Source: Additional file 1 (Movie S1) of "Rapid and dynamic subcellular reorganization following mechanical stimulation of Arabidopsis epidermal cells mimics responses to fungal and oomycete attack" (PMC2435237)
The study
The authors touch the surface of Arabidopsis thaliana cotyledon epidermal cells with a fine glass or tungsten microneedle and film GFP-tagged actin, microtubules, ER or peroxisomes by confocal microscopy, to ask whether plant cells respond to gentle local pressure.

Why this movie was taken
It is the long time series for actin with a glass needle. The plant expresses hTalin-GFP (green), which labels actin microfilaments. Single panel. Each image is a projection of six optical sections through the cortical cytoplasm under the outer epidermal wall. The movie starts when the needle touches the cell and ends 1 h 5 min later; most images are about 40 s apart (94 images stated; playback about 200 times real time). The needle stays mostly transparent but can dim fluorescence behind it. No clock, scale bar or contact mark is visible in the two frames checked, so the exact contact point is unsure.

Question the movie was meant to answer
Does the arrangement of actin change during needle contact, and if so, where and when?

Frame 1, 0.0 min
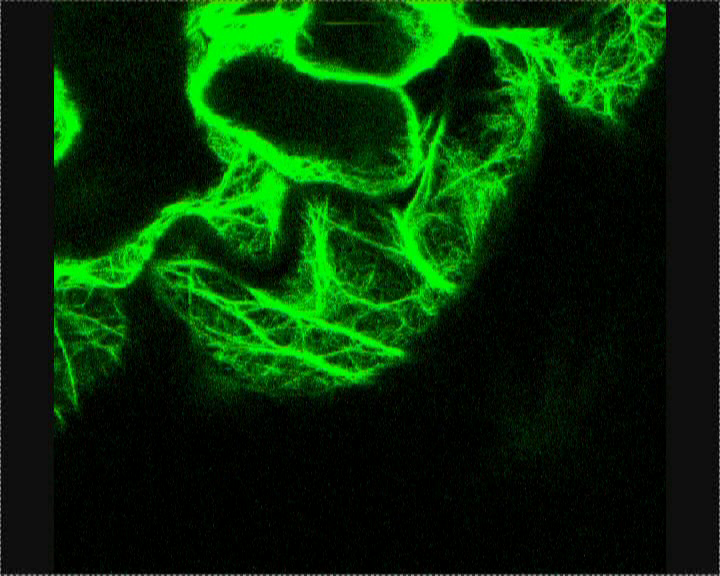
The cells here are epidermal cells of an Arabidopsis cotyledon, each with a large vacuole pressing a thin layer of cytoplasm against the wall. Actin in that layer forms two linked populations: thick bundles, which in plant cells generally serve as tracks for myosin-driven streaming of ER, peroxisomes and Golgi, and a finer, faster-remodelling filament mesh near the plasma membrane. hTalin-GFP binds filaments, so its brightness reports filament density and bundling; talin probes can also promote bundling somewhat.

The needle tests whether gentle pressure on the outer wall, without piercing it, is sensed and passed to this network. Attacking fungi and oomycetes also press on the wall, and in other work host actin often gathers beneath their penetration sites, so force alone could be part of that cue.

At contact, the large lobed cell in the centre carries several heavy bundles running in different directions, with fine filaments filling the spaces between them. They do not converge on one obvious focus, so this is probably close to its resting arrangement. The neighbours above show dense actin around dark interiors, probably vacuoles cut through below the outer cortex. The contact point is not evident, so any later focusing must be judged against this pattern.

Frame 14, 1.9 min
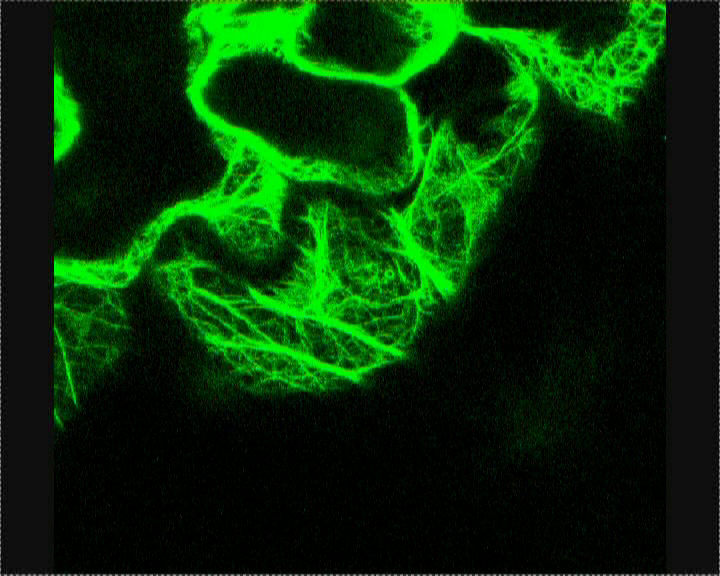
The fine cortical filaments are turning over within a minute or two while most of the heavy bundles stay put, the usual division between a fast mesh and longer-lived tracks (PMC3426786). In the central cell, the thin cable linking the upright bundle to the oblique one is clear for about the first minute, then breaks up into finer, wavier filaments. In the bay between those bundles, short bright filaments and a small ring appear by 1.3 min. The bay starts about a third dimmer than the rest of the cell and is slightly brighter than it by 1.9 min, so it is gaining actin. The ring could be a curled filament or actin wrapped around an organelle, and strong expression of a talin probe can itself induce small actin rings, as in tobacco pollen tubes (PMC5540898).

In the cell's upper-right arm, filaments come to cross at a brighter, star-like node, while the actin-poor area above it widens, perhaps through vacuole movement, a slight focus change or needle shading.

Severing, regrowth and bundling probably drive this remodelling, and unstimulated cells do the same. The bay's gain is early and local, but it has no compact focus yet, so a touch response is possible but unproven.

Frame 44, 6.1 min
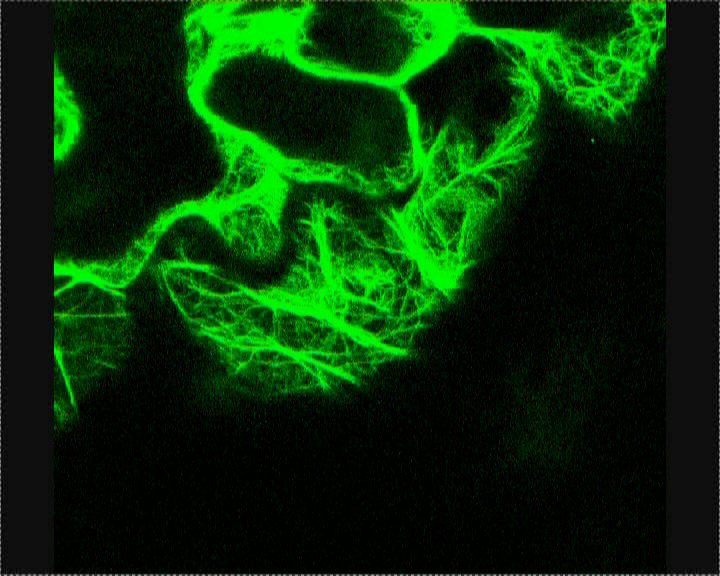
The central cell is gathering actin into a compact patch in the bay between the upright and oblique bundles, making this the best candidate so far for a local touch response. Short filaments there thicken from about 2.6 min and merge into a persistent bright cluster by 4.0 min. By 6.1 min it is denser and filaments fan out from it, while the small ring beside it is no longer distinct. New assembly, capture of nearby filaments and bundling could all contribute. Actin collecting around an organelle would look similar, and the unseen needle tip leaves the link to pressure a guess.

The star-like node did not last: its filaments give way to an oblique bundle by about 4 min, which then thickens, so it was probably a transient crossing. The heavy tracks are also less fixed than they seemed, since the lowest one frays into thinner strands by 6.1 min. The upper-right neighbour's mesh coarsens too, so not all of this remodelling need be a local response.

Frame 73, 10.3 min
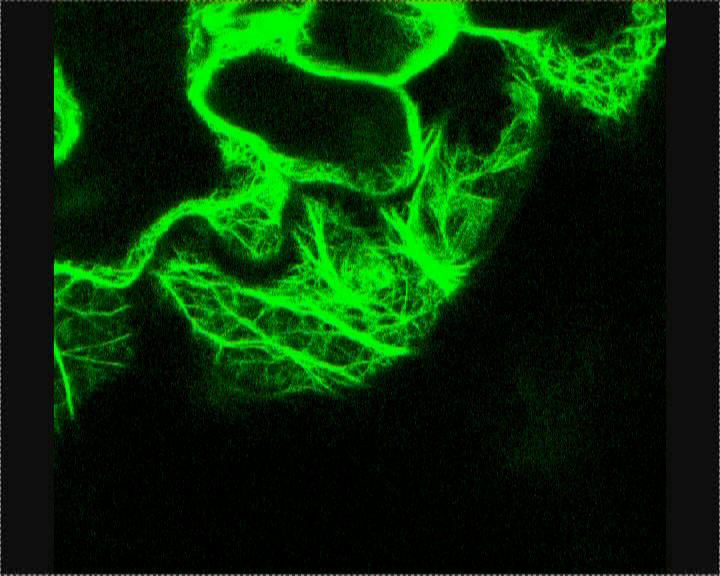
The central cell is holding and enlarging its actin patch, and this persistence strengthens it as a local response: the cluster stays in the same bay throughout, while the mesh around it keeps turning over. Its form changes from an irregular clump to a rounded whorl, with curved filaments wrapping around a dense core by 9.6–10.3 min. The upright bundle now slants into the patch's flank, and a shorter bundle stands beside it, so new or captured filaments are probably being bundled toward this site. Circular wrapping would fit actin organising around a pressed spot of membrane, but also around an organelle such as the nucleus, which this probe cannot show.

On the other side of the patch, the heavy oblique bundle begins to fray at its outer end, where a fan of short spikes spreads toward the cell margin from about 8.3 min and is clear by 10.3 min. In the lower-left lobe, fine mesh gives way to fewer, thicker, branching cables with clearer gaps, also from about 8.3 min. Side-by-side bundling could do this, as could filaments being lost there while they gather at the patch. The upper-right arm of the cell also rearranges into new straight bundles, so remodelling is widespread, but only the bay shows sustained accumulation in a compact focus.

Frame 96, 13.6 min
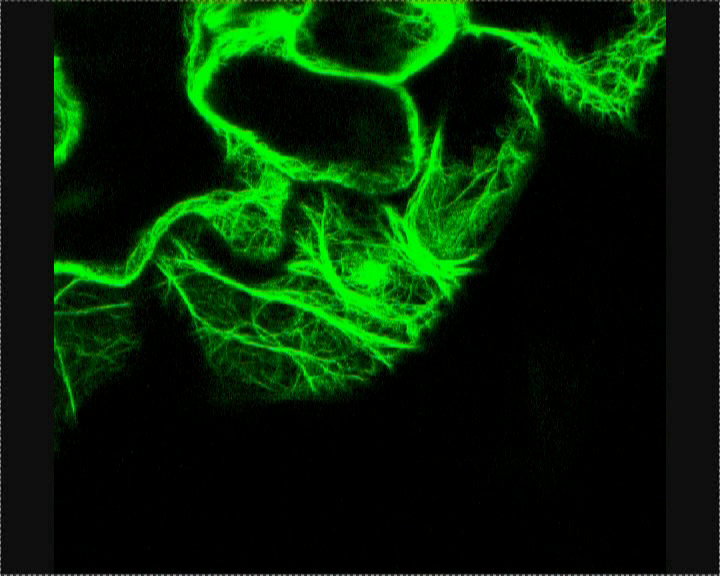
The central cell is condensing its actin patch from a loose whorl into a compact core, as expected if bundling and filament capture now outweigh spreading. Curved filaments wrap most widely around the bay at 11.4 min. By 13.0 min they form a coarser ring around a bright centre, and at 13.6 min a solid knot sits in a sparser zone crossed by thin, partly radial filaments. The empty background falls almost to zero over the 12.7 and 13.6 min images, so a detector change that strips away faint actin probably exaggerates this compaction, though the ring filling in to a knot is a real change of form. The fixed position favours a local response, though an organelle caged in actin still fits.

In the upper-right arm, the crossing bundles give way by about 12.4 min to a fan of fine, nearly parallel filaments running into the heavy oblique bundle, which probably acts as an anchor. The actin-poor area beyond it widens. In the lower-left lobe, a thin loop appears at 13.6 min, much larger than the earlier ring, so circular actin alone does not mark contact.

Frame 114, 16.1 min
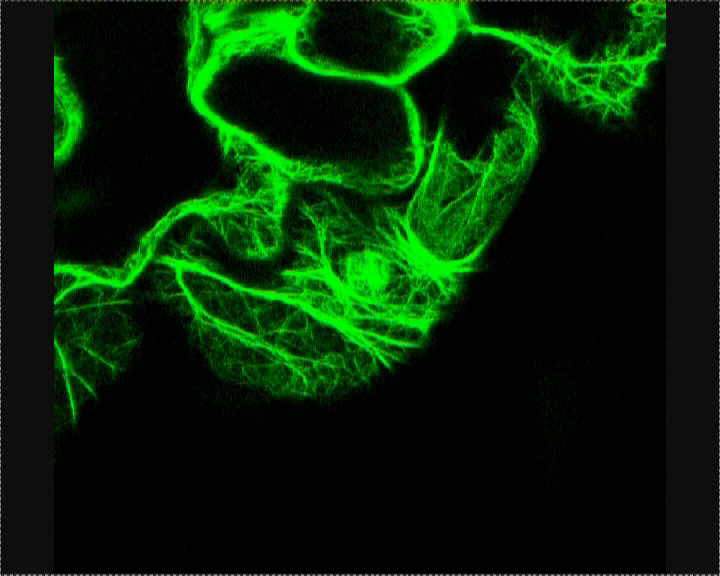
The central cell is rebuilding its actin patch as a rounded, caged body, so the condensation I described at 13.6 min was a passing phase rather than a trend. The knot broadens by 14.4 min into a filled disc. By 15.3 min small dark gaps open in it, and at 16.1 min a curved rim partly surrounds a still-dense core. Its centre stays in the same bay, so actin is probably being retained there while individual filaments turn over. That strengthens the case for a stable local cue, but a rim around a core also suits an organelle such as the nucleus held in an actin basket.

The upright bundle beside the patch loosens into thinner strands, perhaps releasing filaments to it. In the upper-right arm, fine mesh spreads out to the margin, and a smooth cable joins the heavy oblique bundle along the outer edge by 16.1 min. The lower-left loop is gone by 14.4 min, so unlike the patch it was transient.

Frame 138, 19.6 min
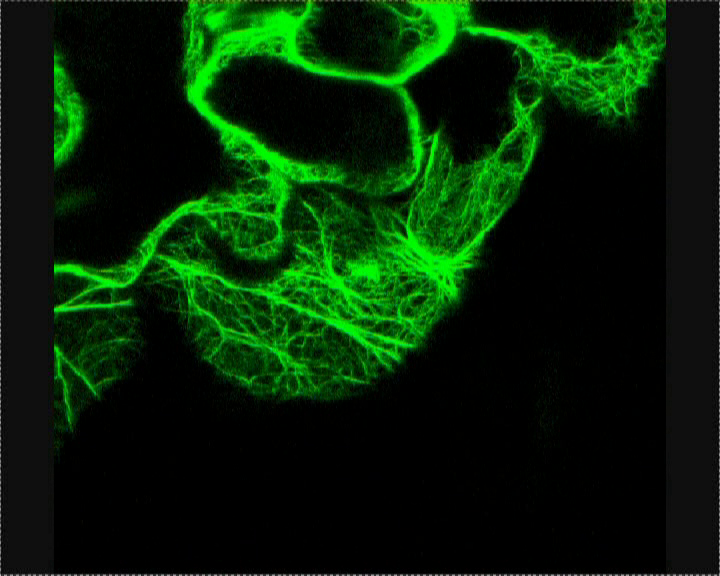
The central cell packs its actin patch into a solid disc and then largely takes it apart, so the patch is less stable than my 16.1 min note suggested. The caged body loosens by 17.3 min and fills in by 17.9 min. By 19.0 min it is an open tangle, and at 19.6 min only a small, bright remnant is left in the same bay. Losing that much within about two minutes probably takes severing and unbundling as well as slower assembly. Either a fading touch response or a caged organelle moving away would fit.

The same cell meanwhile shifts from heavy tracks toward fine mesh: the lower-left lobe's long bundles fray into branching filaments, most clearly from 19.0 min, and the lobe's share of the signal rises slightly. Actin released from the patch and bundles could feed this mesh, but a slight focus shift toward the outer membrane could exaggerate both changes. At the base of the upper-right arm, the smooth bend where the oblique bundle meets the edge cable sharpens from about 17.9 min into a star-like junction, now a larger focus than the patch. The edge cable stays attached and can be followed farther along the arm's outer margin by 19.6 min, so the junction is probably anchored on lasting tracks.

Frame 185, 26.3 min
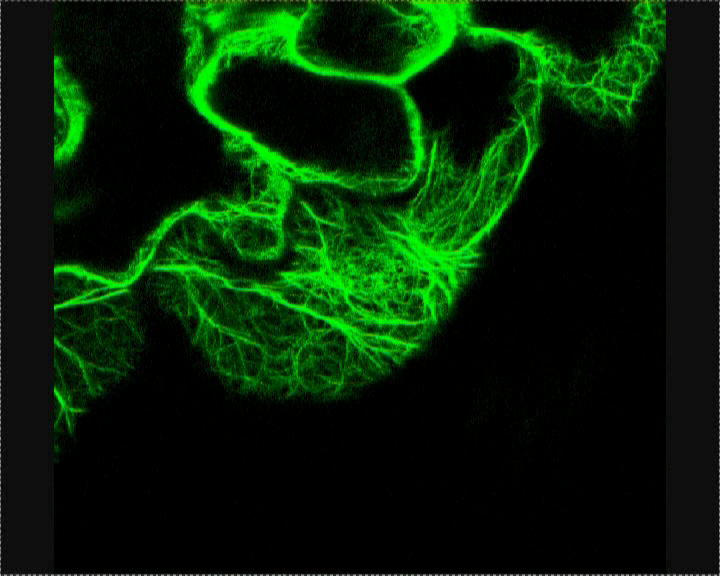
The central cell replaces its compact actin patch with a broad, dense mesh around the same bay, so the loss at 19.6 min was not the end of actin gathering there. The remnant swells briefly into a fuzzy cluster at 21.9 min and breaks into small bright fragments by 22.9–24.0 min. Curving filaments then crowd the area at 25.1 min, and by 26.3 min a fine, tangled mesh fills most of the space between the upright bundle and the star-like junction. Local assembly of short, poorly bundled filaments would probably produce this texture. It fits a lasting response to pressure spread over a wider area, and fits a single caged organelle less well.

The lower-left lobe meanwhile thins: its branching cables fade, leaving sparse filaments and a large loop visible from 22.9 min. Actin may be shifting toward the bay, though a small tilt or focus change could add to the contrast. The star-like junction persists but looks looser by 26.3 min.

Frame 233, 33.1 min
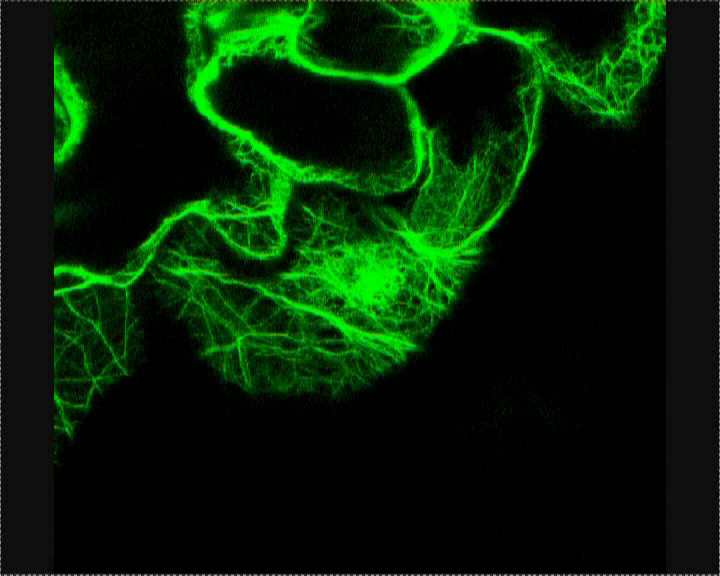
The central cell gathers its diffuse mesh back into a dense actin focus, so the broad mesh at 26.3 min now looks like a transitional stage rather than a response settled over a wider area. Bright clumps with dark gaps between them form in the bay at 28.0–28.6 min and merge into a solid core by 28.9 min, within a single image interval. That core persists to 33.1 min, fringed by fine, partly radial filaments. Rapid gathering followed by a hold suggests that local assembly and filament capture now outpace loss. Repeated rebuilding in the same bay favours a lasting local cue, probably the needle, though an organelle returning to the bay could do the same.

In the upper-right arm, long bundles give way to fine mesh by 29.7 min, while the edge cable and star-like junction join into a smooth arc. The lower-left lobe loses its loop and gains straight, crossing cables by 33.1 min. The adjacent cell on that side coarsens similarly, so this bundling need not be a touch response; only the bay builds a compact focus.

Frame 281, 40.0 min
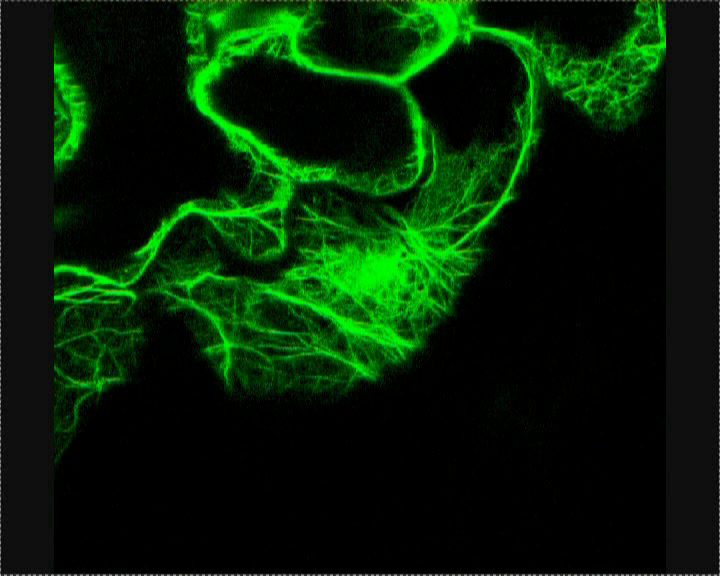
The central cell is holding its rebuilt actin focus and turning it into a radial array, with a dense core in the same bay throughout. The core is roundest at 34.3 min. From 36.6 min it broadens, and straighter filaments fan from it, most clearly toward the small neighbouring lobe it faces. A solid core has now lasted about eleven minutes while its fringe keeps changing, so assembly and capture probably balance severing there. Radial filaments could be tracks converging on a pressed site: around powdery mildew entry sites, an actin patch forms first and radial bundles anchored to it follow (PMC9531028). Actin radiating from a nucleus would look much the same.

The star-like junction splays toward the focus until their filaments interlace. In the lower-left lobe, the crossing cables give way to longer bundles running roughly alongside the heavy oblique one, with a curved cable along the lobe's side by 38.9–40.0 min. Both neighbours also rearrange, the upper-right one into a honeycomb-like mesh, so turnover is general. Within the central cell, the junction has by now also lasted about twenty minutes as a second convergence point, and what sets the bay apart is its dense core.

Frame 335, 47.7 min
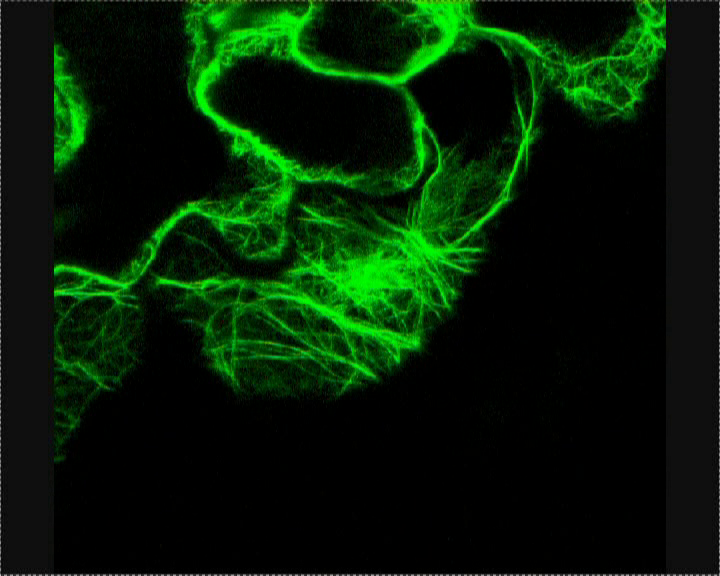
The central cell maintains its actin focus in the same bay, so a dense core has now lasted about 19 minutes, far longer than its individual filaments seem to. The core tightens into a rounded mass at 43.9 min, then loosens and spreads sideways by 47.7 min, with straighter filaments reaching toward the facing lobe. Continued assembly and capture probably balance severing. This supports a lasting local cue, though an actin-wrapped nucleus remains possible.

The star-like junction draws its splayed filaments into stout, distinct bundles, and a cable along the inner side of the upper-right arm reaches it by 47.7 min, so the cell's second convergence point is also being reinforced, probably by side-by-side bundling.

Elsewhere, the edge cable splits into thinner strands, and the lower-left lobe replaces its branched side cable with an upright bundle by 42.6 min, then with slanting, crossing bundles by 47.7 min. The small facing lobe forms and loses a loop, so general turnover continues.

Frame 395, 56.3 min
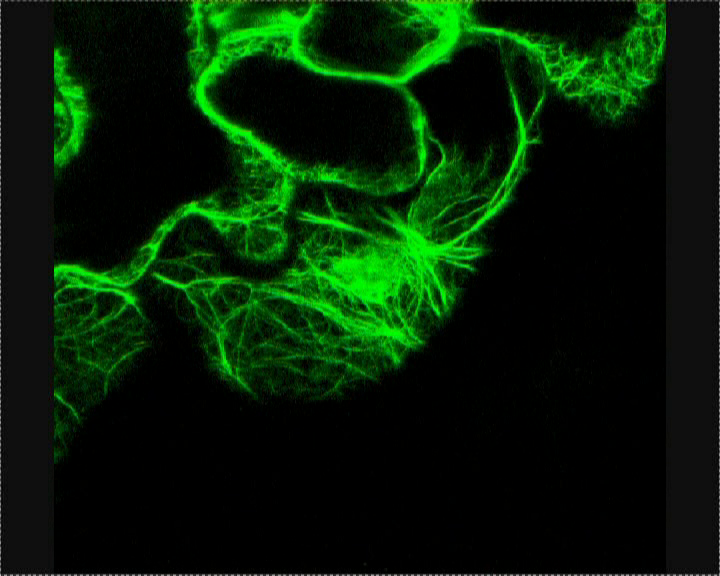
The central cell keeps its actin focus in the same bay, which now holds a dense core for about 27 minutes, while one of its heaviest tracks comes apart. The core grows diffuse and feathery, its dense part smallest at about 51 min, then refills from about 53 min into a smooth, bright mass that holds to 56.3 min. This swing without loss suggests that assembly and capture keep replacing severed filaments. It fits a sustained touch response, but a nucleus wrapped in actin remains possible.

The long oblique bundle between the focus and the lower-left lobe stays stout until 53.4 min, then splays within a few minutes into thin, wavy strands that partly reach toward the focus. Unbundling there may supply filaments to the core, though the timing alone cannot show this. The lower-left lobe likewise exchanges its long slanting bundles for finer mesh, keeping a cable along its side.

The star-like junction persists and gains tracks: the upper-right arm bundles some of its mesh into curved strands leading to it, and a straight bundle beside the small facing lobe thickens and lengthens toward it. The upper-right neighbour's mesh coarsens too, so remodelling remains general.

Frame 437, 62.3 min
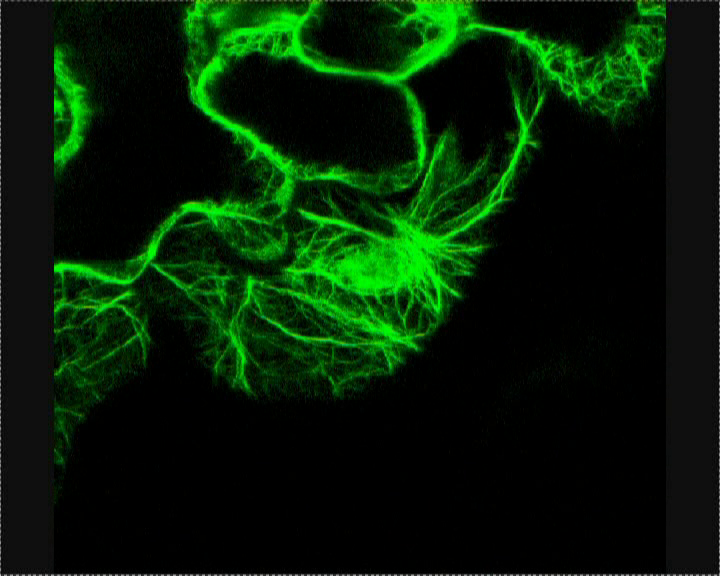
The central cell ends the hour with its actin focus still in the same bay, so a dense core has now lasted about 33 minutes. It keeps its place but not its shape: it stays compact to about 60.3 min, then spreads sideways into an elongated mass, wrapped by curved filaments and nearly joined to the star-like junction by 62.3 min. Continued assembly and capture would explain a lasting focus built from short-lived filaments. That fits a sustained response to touch, although without a visible tip or nuclear marker, an actin-wrapped nucleus is not excluded.

The junction also recruits: the straight bundle from beside the facing lobe now runs all the way to it, and mesh in the upper-right arm gives way to straight bundles fanning from it by 61.3–62.3 min, probably by side-by-side bundling, while the edge cable thins and frays at its far end. In the lower-left lobe, a strand joining the side cable thickens into an upright branch from 60.3 min, as the cable crossing above it fades. The lower-left neighbour rebundles too, so general turnover continues. A slight focus shift may exaggerate the last step, when the facing lobe also changes.

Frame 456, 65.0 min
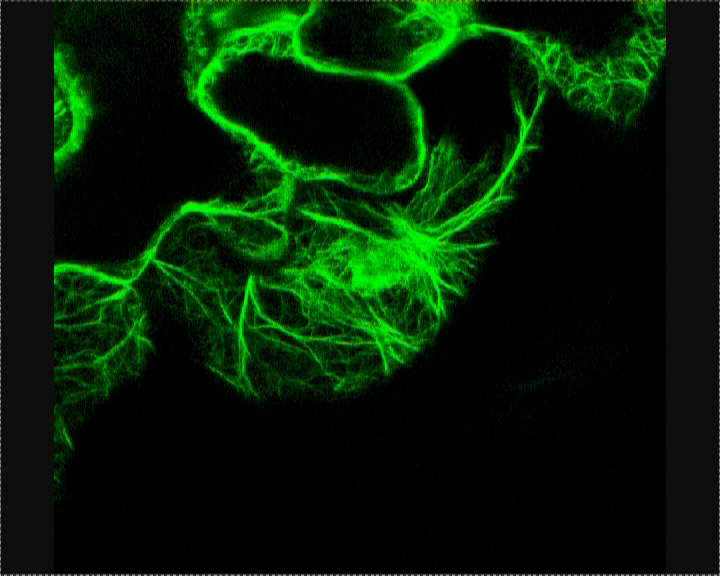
The central cell ends the movie still holding its actin focus, now about 35 minutes old, but with less actin packed into its dense part. The elongated mass holds until about 63.7 min. Its side away from the star-like junction then opens into fine, tangled filaments, leaving a smaller core beside the junction by 65.0 min. Severing and unbundling probably outpace capture on that side for now. Earlier loosenings reversed, so this need not mean that the response is ending.

The longest oblique strands below the focus also loosen into wavy mesh, while the lower-left lobe's upright branch straightens into one clean bundle and the edge cable separates into parallel strands near the junction. Bundling and unbundling thus run side by side in one cell.

Over the hour, actin repeatedly gathers in one bay, as a local response to touch would predict. Without a visible tip, nuclear marker or untouched control, the movie alone cannot prove that pressure caused it.

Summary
Arabidopsis epidermal cells keep actin in a thin cortical layer as heavy bundles, which in other work carry organelle streaming, and a finer, fast-turning mesh. At contact, the central cell's bundles share no obvious focus. From about 1.3 min short filaments gather in the bay between its upright and oblique bundles, making a bright cluster by 4.0 min and a rounded whorl by 10.3 min. The patch condenses and loosens repeatedly, is nearly dismantled at 19.6 min, and returns as a broad mesh by 26.3 min. A dense core re-forms by 28.9 min and stays in the bay to 65.0 min, though smaller at the end. Filament assembly, capture and bundling probably balance severing there. Beside the bay, the oblique bundle frays at its outer end from about 8 min and becomes a star-like junction, a second convergence point, from about 18 min. Elsewhere, heavy tracks fray and re-form, and neighbours remodel too, so general turnover accompanies the local gathering.

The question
The movie answers this partly. Actin arrangement clearly changes during contact: 0.0 min shows no dense focus in the bay, whereas 10.3, 47.7 and 65.0 min show one, and 26.3 min shows crowded mesh there. The change starts within about two minutes: the bay's signal is about two-thirds of that in the rest of the cell at contact, slightly above it at 1.9 min, about 1.7 times it at 10.3 min and about 3 times it at 47.7 and 56.3 min. Part of the rise near 13 min reflects a detector change, and the gain is interrupted around 19.6 min. This fits a local response to pressure. Two sister movies with a visible needle support that reading: in one (Additional file 4) a compact actin cloud grows from small tufts at the tip, alternating between gapped and solid forms, and in another (Additional file 3) bundles come to converge near the tip. In this movie itself cause is not shown: the tip is invisible, there is no record before contact or after withdrawal, and no untouched control. An actin-wrapped nucleus could look similar, and neighbours also rearrange.

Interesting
1. The central cell takes down its patch and rebuilds it in the same place (19.6–28.9 min). The site may keep a cue that outlasts the filaments, or an organelle may leave and return. The cycle is clear in outline, its cause uncertain. Imaging actin with a nuclear marker and a visible tip, using needle withdrawal and latrunculin, would separate these.

2. The star-like junction persists from about 18 min and collects bundles. It could be a membrane or wall anchor, part of a wider pressed zone, or even the touched spot itself. I am confident that it lasts, unsure of its role. Moving the needle would show whether it follows contact; formin or myosin mutants could test how it forms.

3. The lower-left lobe thins while the bay fills with mesh at 26.3 min, but later rebundles. Actin may be drawn from a shared pool. Confidence is low, because focus or bleaching could contribute. Photoactivatable actin and full-depth stacks in touched and untouched cells would test this.

